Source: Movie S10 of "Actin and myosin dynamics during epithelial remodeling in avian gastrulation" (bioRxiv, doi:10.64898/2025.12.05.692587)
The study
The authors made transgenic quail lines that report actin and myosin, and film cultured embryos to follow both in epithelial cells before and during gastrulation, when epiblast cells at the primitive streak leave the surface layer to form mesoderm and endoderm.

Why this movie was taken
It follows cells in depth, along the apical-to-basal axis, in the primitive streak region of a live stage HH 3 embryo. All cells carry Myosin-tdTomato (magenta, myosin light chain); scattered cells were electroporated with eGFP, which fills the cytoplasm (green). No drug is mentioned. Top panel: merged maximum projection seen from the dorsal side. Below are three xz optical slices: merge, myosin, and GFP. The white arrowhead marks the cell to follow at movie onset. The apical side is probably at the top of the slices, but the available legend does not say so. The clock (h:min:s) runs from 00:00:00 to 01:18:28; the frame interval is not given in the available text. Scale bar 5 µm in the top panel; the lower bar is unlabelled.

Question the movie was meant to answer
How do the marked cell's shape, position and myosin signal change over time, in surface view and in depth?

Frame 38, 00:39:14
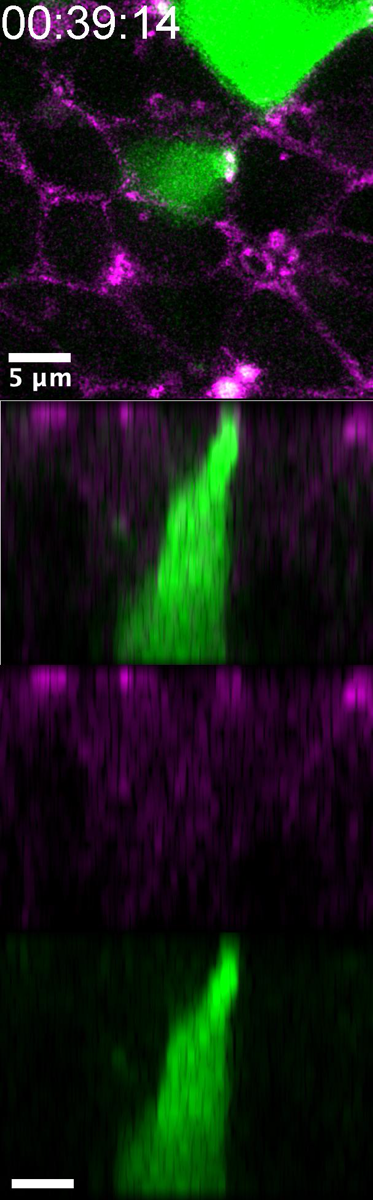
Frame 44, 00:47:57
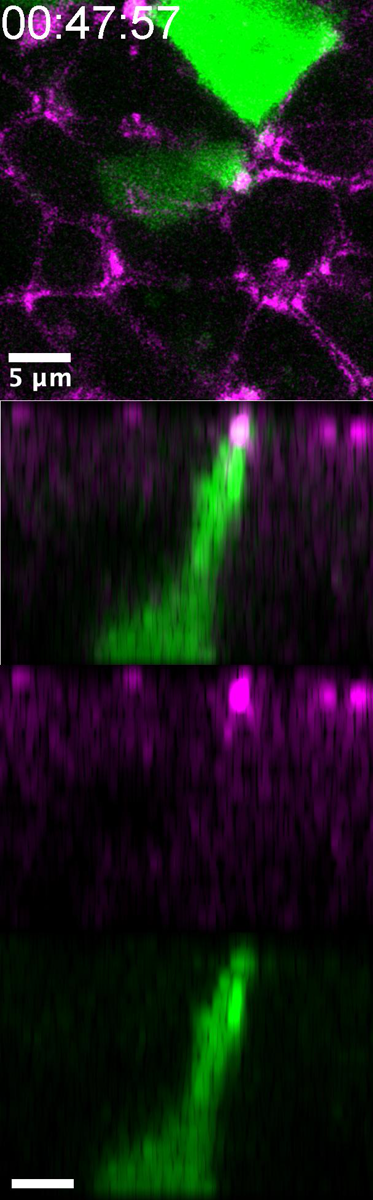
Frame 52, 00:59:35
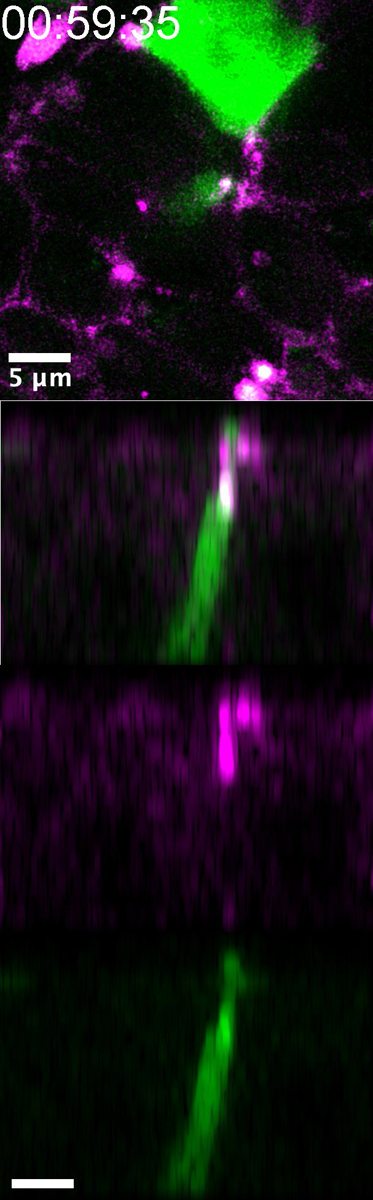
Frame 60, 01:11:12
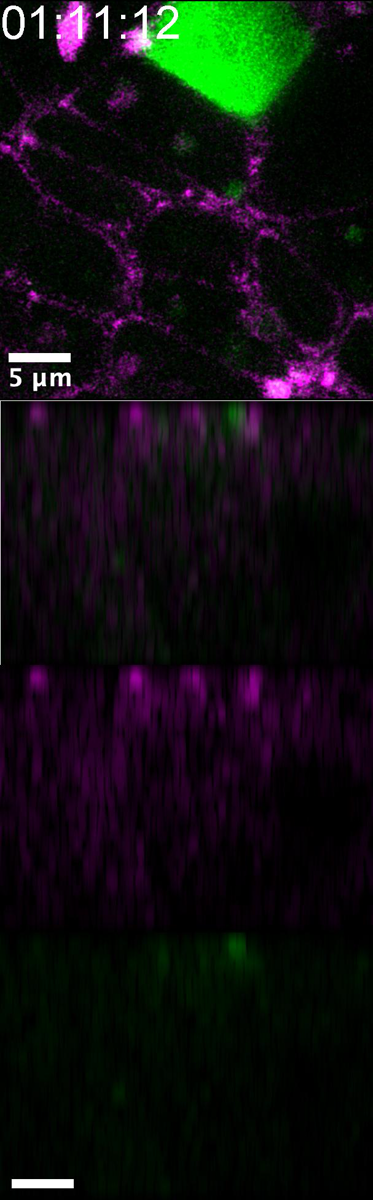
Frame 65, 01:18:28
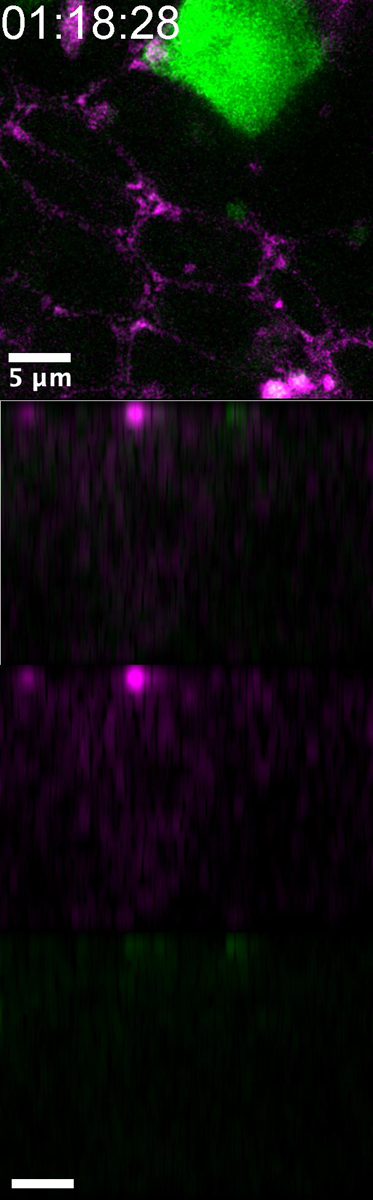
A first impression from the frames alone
The marked cell retracts on a thin apical tether and may leave a small apical remnant behind. Seen: the eGFP-filled neck sinks below the junctions while a thin strand ending in a knob still reaches junctional level. A gap opens in the slice at frame 54. By frame 55 a round eGFP dot about 1.6 µm wide, with little myosin, is resolved beside the exit site. It then stays close to the resealed border until the end. At frame 54 a pale patch with both eGFP and myosin lies between the cell's myosin focus and the vertex, and could be an intermediate. Known: delaminating neurons in chick spinal cord shed their apical tip by actomyosin-dependent abscission (PMC5653239). Inference: an ingressing epiblast cell could also cut off its last apical attachment rather than dismantle it, leaving junction or polarity proteins at the surface. Other faint eGFP dots in the field keep debris as a serious alternative.

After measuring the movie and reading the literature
Departing embryo cell may shed its tip
In one of two filmed green-labelled quail embryo cells leaving the surface layer, a thin strand to a small surface knob faded out as the cell sank, and a dot about 1.5 micrometres wide was then seen at the surface, but whether the dot came from that cell is not proven.

First, the limits. The claim rests on one event, 1 of 2 eGFP-labelled ingressions; the other (Movie S9) shows no new dot in the frames sampled. The deciding tests, tracing the raw z-stack and imaging membrane and junctions faster than every 87 s, cannot be run on the released files.

An epiblast cell leaving the primitive streak must release its neighbours at the apical surface, a step the preprint calls uncharacterised. Does this cell take its whole apex along?

Seen: a thin eGFP strand links the sinking cell to an apical knob. Its faintest point reads 39, 64, 26 in frames 51-53 and 11 in frame 54, against a background of about 7.5. Tissue drifts towards the top of the stack meanwhile, so drift did not make the cell sink. The GFP depth view covers about 4 µm in y, so the gap is unlikely to be the strand leaving the plane; myosin is a thin cut, so colour overlap in depth is inexact. An apical GFP spot is present in every frame from 51 to 65, and a surface dot 1.3-1.6 µm wide with near-background myosin from frame 55. At frames 52-53 a myosin focus lies below the knob, on the departing cell. The pale patch at frame 54 holds more GFP than bleed-through predicts.

Against a remnant: between frames 54 and 55 the position jumps about 1.9 µm, the depth row changes from 28 to 11 and the myosin signal is lost. Strand brightness is not monotonic. Other dots appear at about the same time, one entering from the right. The dot slips about 2 µm against the tissue. From frame 55 it sits at the stack's top edge, so its height is unknown.

For a remnant: the apical spot precedes the break, and no separate dot lay along the knob's column at frame 53. S11 debris is myosin-rich in one cell, but S9 apoptotic fragments include myosin-poor ones, so this does not exclude debris.

I put a shed remnant at about 50% and drifting debris at 38%. The mechanism, active abscission or bleb pinching, is untested.

Supp Fig 3B pictures knob and dot without comment. Apical abscission is established in chick neurons (PMC5653239). What remains new is a possible single case in a streak cell.

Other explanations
1. Debris drifting above the epiblast, coinciding with the exit: about 38%. For: a second dot of similar size (1.0-1.5 µm, GFP 19-38, low myosin) enters from the right edge at frames 52-56, and others lie near the large green cell from about frame 53-55; the dot slips against tissue; the paper describes apoptotic debris drifting under the vitelline membrane. Against: the apical spot is present from frame 51, before the gap; no dot is seen approaching; the apical apoptotic debris in the one S11 cell is myosin-rich. However, apoptotic cells also shed GFP fragments with little myosin (S9 right column), so low myosin does not exclude debris. The two dots' steps correlate weakly (r about 0.4, 9 steps): undecided.

2. Whole apex withdraws and the frame 51-54 knob belongs to the strand or is bleed-through, the dot being unrelated: about 9%. Against: the knob's GFP survives bleed correction.

3. Bleb of the neighbouring large eGFP cell: about 3%. That cell's tip is about 40 px away and no connection was seen.

4. The gap is the strand leaving the slice: unlikely given the 4 µm GFP slab. A strand dimmer than noise is not excluded.

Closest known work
Nearest paper opened: PMC5653239 (passages). Newborn chick spinal-cord neurons shed the apical tip by actomyosin-mediated apical abscission; a particle remains while the process withdraws; it credits Das and Storey 2014. Same: avian epithelium, thin apical process, particle at the surface. Differs: neurons, membrane/actin/microtubule markers, many cells. What would be new: the same outcome in a primitive-streak epiblast cell, seen here once and not proven.

PMC10171865 (opened; keyword search for fragment, tether, retract, detach, left behind, apical process, abscission, bleb gave no match): ratchet-like constriction in mouse ingression.

Not opened, search openings only: PMC7892903, PMC5945229, PMC7252506, neuronal delamination.

Five searches listed no report of tip shedding by amniote streak cells; they cover only openly licensed titles and abstracts.

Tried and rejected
Bleed-through as the whole cause: rejected by regression. Stack drift as the cause of sinking: rejected, tissue drifts the other way. Thin-slice gap: made unlikely by slab fitting; dots at y 228-233 and y 133-143 are absent from the GFP depth panel, so the slab is limited. Shared jitter of dots as a sign of floating: r about 0.4 on 9 steps, inconclusive. Census of isolated dots in every third frame: none as strong as this one (filter response over 30) before frame 56 in the sampled frames, but the bright cell hides the key area. Myosin fades strongly (mean 109 to 15), so late low myosin was judged only against local background. A constant dot height above the junctions was considered as evidence and dropped, because the spot sits near the top edge of the stack from frame 55.

